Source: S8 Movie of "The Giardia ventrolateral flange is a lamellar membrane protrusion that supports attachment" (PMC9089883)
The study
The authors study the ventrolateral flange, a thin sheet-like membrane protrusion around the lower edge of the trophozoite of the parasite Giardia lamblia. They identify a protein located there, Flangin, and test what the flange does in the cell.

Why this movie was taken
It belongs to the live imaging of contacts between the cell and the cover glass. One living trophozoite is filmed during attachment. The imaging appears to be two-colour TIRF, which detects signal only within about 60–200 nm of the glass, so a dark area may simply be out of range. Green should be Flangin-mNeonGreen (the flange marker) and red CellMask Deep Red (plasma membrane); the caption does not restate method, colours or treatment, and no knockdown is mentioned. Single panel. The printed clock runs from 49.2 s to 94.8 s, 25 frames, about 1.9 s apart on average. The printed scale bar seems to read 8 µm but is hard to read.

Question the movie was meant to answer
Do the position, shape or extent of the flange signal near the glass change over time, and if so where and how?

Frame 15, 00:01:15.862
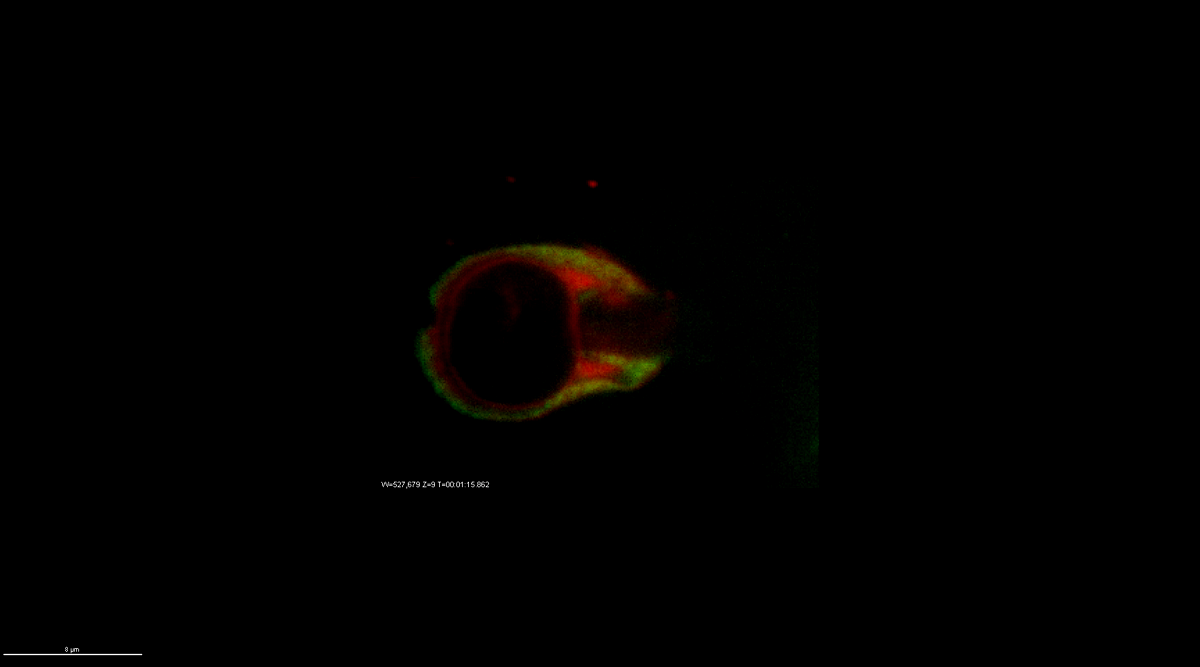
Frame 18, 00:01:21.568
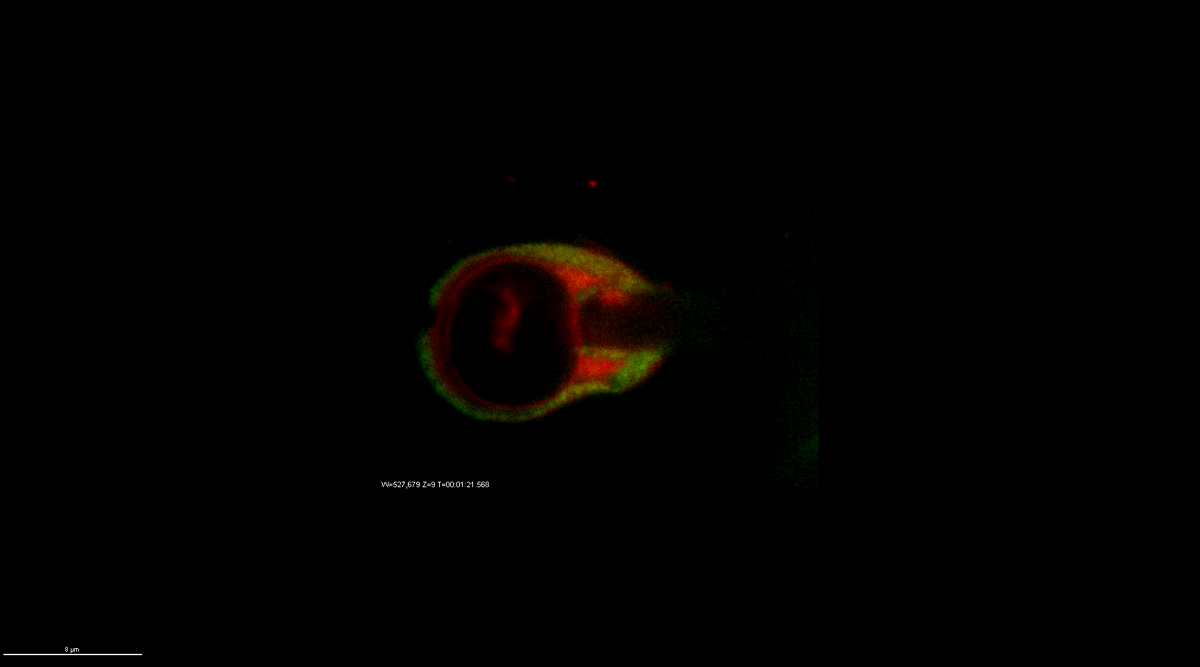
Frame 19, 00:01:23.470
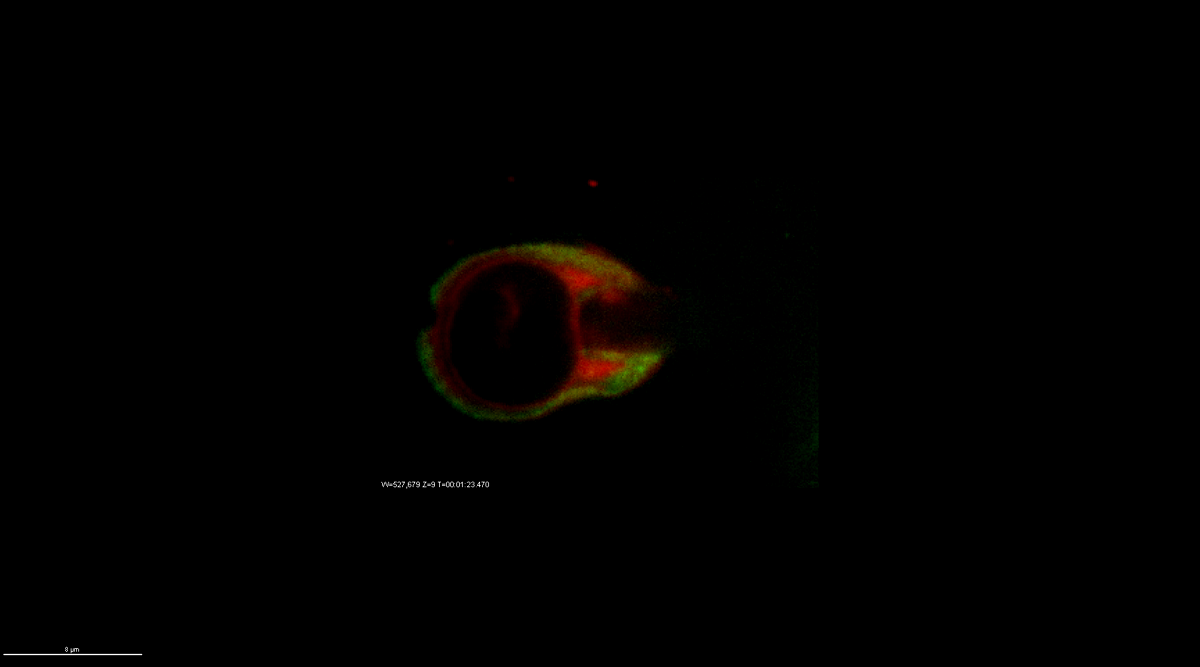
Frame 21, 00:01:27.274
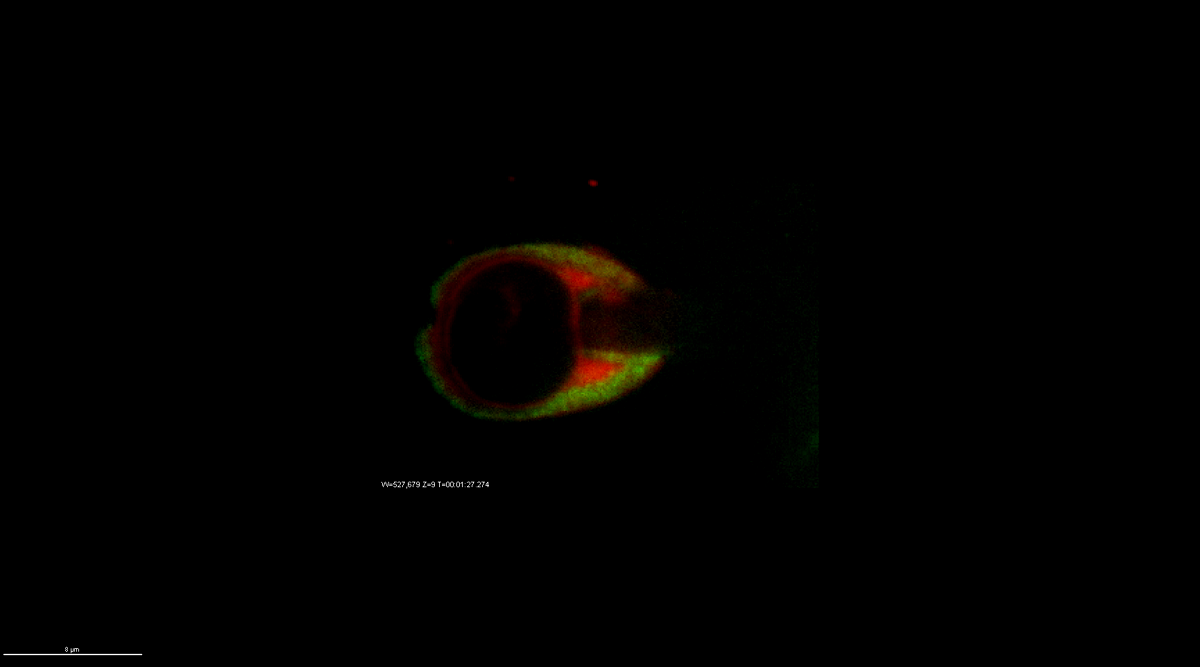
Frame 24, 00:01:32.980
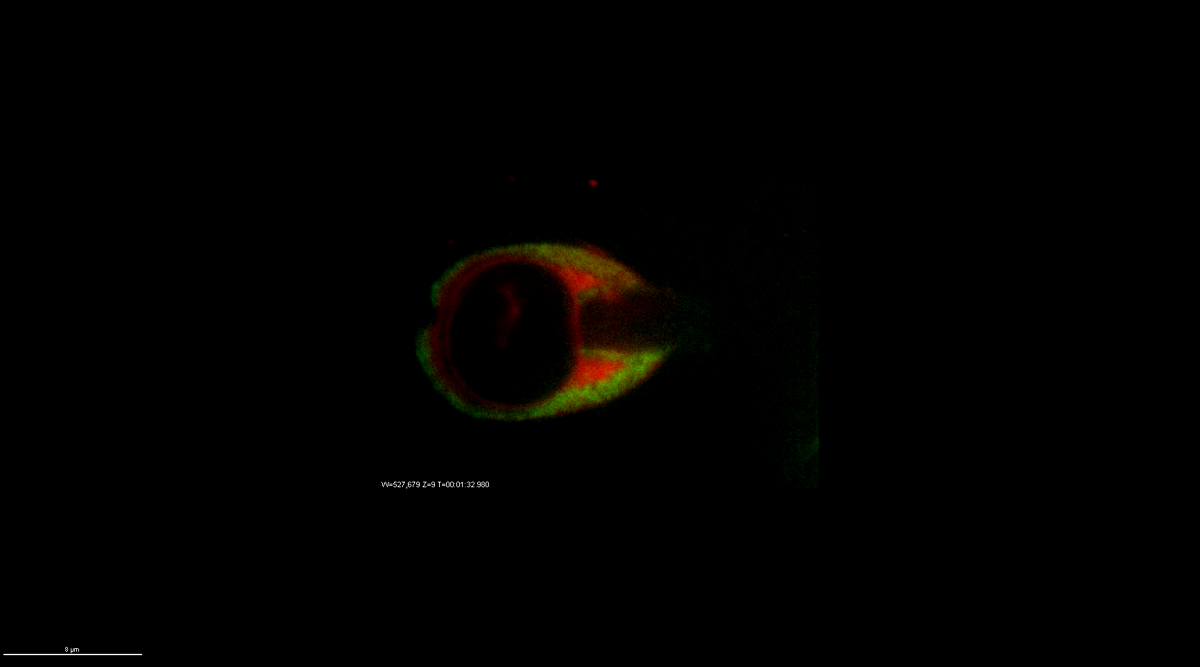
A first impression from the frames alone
The newly exposed flange has a higher Flangin to CellMask ratio than flange that was on the glass all along. Seen: in frames 14-19 the spread tip is strongly Flangin-weighted, while the adjoining unopened strip carries relatively more CellMask. From frame 20 the whole opened sheet is Flangin-weighted, whereas the opposite flange looks dimmer and more mixed than at the start. Established: mNeonGreen bleaches mainly where the evanescent field reaches, and a lipid dye usually diffuses much faster than a structural protein. Inference: the sheet may carry Flangin that had been held outside the field and so escaped bleaching, while mobile CellMask had mixed with the bleached pool. Bleaching would then act as an accidental tag for a stored reserve of flange, and the persistence of the ratio would suggest slow Flangin exchange. Alternatives are a closer approach to the glass, which favours the shorter-wavelength channel, real Flangin enrichment, or poor dye access to a fold.

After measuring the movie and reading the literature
Unfolded Giardia flange looks richer in flange protein
In one Giardia cell, a folded flank of the skirt-like rim opened onto the glass and showed about 1.6 times more flange protein relative to membrane dye than the opposite flank, most likely because the opposite flank had been bleached by the light and the opening flank moved closer to the glass.

The tests that would settle the cause cannot be run here, and one prediction of the first reader's idea came out against it. This is one opening in one cell.

The flange is a thin skirt around the Giardia cell. One posterior flank starts as a narrow strip and opens into a broad sheet, first at the tip (frame 14), then along the rest in one step (frames 19-20). The first reader saw that the sheet looked richer in Flangin relative to membrane dye.

That is there in the pixels. Before opening the two flanks had the same ratio (0.984 +/- 0.039). In 6 of 6 frames afterwards the newly opened area is 1.63-1.71 times the opposite flank. Red is about equal on the two flanks; green is 1.7-2.2 times higher. Saturation, drift and plausible display offsets do not remove it. The title is too broad: the anterior rim has high ratios without opening, though its red is dim.

Bleaching probably explains the difference between flanks. On the opposite flank green fades twice as fast as red, allowing up to a 2.4-fold excess if illumination began at clock 0. FRAP in the paper shows little Flangin recovery (S3).

But a hidden, unbleached half appearing beside an exposed, bleached half should leave a dim band. It is absent at 4 of 4 positions (halves 1.00-1.18, model 0.56-0.76). Flattening of the whole flange toward the glass would remove the band. Integrated across the flange, the step from frames 17-19 to 20-22 raises green and red nearly as one-angle TIRF predicts, although with frames 11-13 as reference red falls short at 3 of 4 positions. Fig 1B shows that the flange can bend.

Several measurements count against a tidy story. The strip bleached at about 0.75 of the opposite flank's rate, so it was not well protected. The open tip shows no net green loss. Core red falls against one reference and rises against another. A red-poor pocket at the fold front fills in over seconds, from slow dye entry or settling.

My conclusion is bleaching of the opposite flank plus lowering of the folded one (65%, inferred). The paper reports unfurling and stable Flangin, not the ratio. Since the ratio mostly reflects light history and height, I score it low.

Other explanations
1. Closer approach alone, same TIRF angle (12%). For: integrated red and green from f17-19 fit it, and it explains the missing dim band. Against: the flanks differ in green but not red after opening; theory gives a ratio gain of only 1.13 for green x1.7, against 1.63-1.71 seen in the new area over the opposite flank. Separate laser angles were not excluded; the Methods passage read gives none.
2. Extra CellMask in the strip from overlapping or neighbouring membrane, lost on opening (contributor, 45%). For: core red x0.88 against f11-13. Against: x1.23 against f17-19, and integrated red rises at 4 of 4 positions.
3. Slow dye entry into the fold (contributor at the front, 30%). For: a red-poor pocket at the front, tip red rising while green is nearly flat after f16. Against: the ratio stays high afterwards with red equal to the opposite flank. A settling sheet fits as well.
4. True Flangin enrichment on that flank (8%). For: one flank is brighter in the single stage IV cell of Fig 6A. Against: strip and opposite ratios were equal before opening (0.984 +/- 0.039).
5. Clipping, gamma, drift, saturation or channel shift (5%). Against: checks.

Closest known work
PMC9089883 (opened, passages and figures): nearest. Same movie; reports unfurling and stable Flangin. Left as new: only the ratio difference in this one opening.
PMC4595625 (opened, passages): 488/638 nm TIRF ratio reports height and was corrected for differential bleaching. Same optical principle; other cells, and both dyes on one protein.
PMC3150270 (opened, passages): TIRF of membrane-dyed Giardia; says the flange lies flat; one dye, no Flangin or ratio.
PMC4285862 (opened, passages): laser wavelengths give different penetration depths; review.
PMC2652108 (search result only, not opened): bleached against unbleached lamellipodium used to separate actin pools; other organism.

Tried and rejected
First crops and the whole-region table in a check covered mainly the wrong part of the frame and were redone. Fixed-ROI sheet ratios mix in lateral shield; depth-matched profiles were used. My earlier statement that more than a third of the core ratio gain over the f11-13 strip came from red was wrong: it is about a quarter (log 1.42 against log 0.88), and it reverses with f17-19 as reference. My earlier near-exclusion of height was too strong and was weakened after a check. Bleaching of the newly opened area over f20-25 (green -0.0089 +/- 0.0034/s) matches the general rate but 6 frames cannot discriminate; the open tip showed no net green loss over f15-25 (+0.0061 +/- 0.0023/s), against simple bleaching of a fully settled sheet. Total lower-flank green rises 1.8-fold raw, 2.7-fold normalised; the normalisation assumes equal bleaching and is not used. Channel shift is at most 1.5 px.

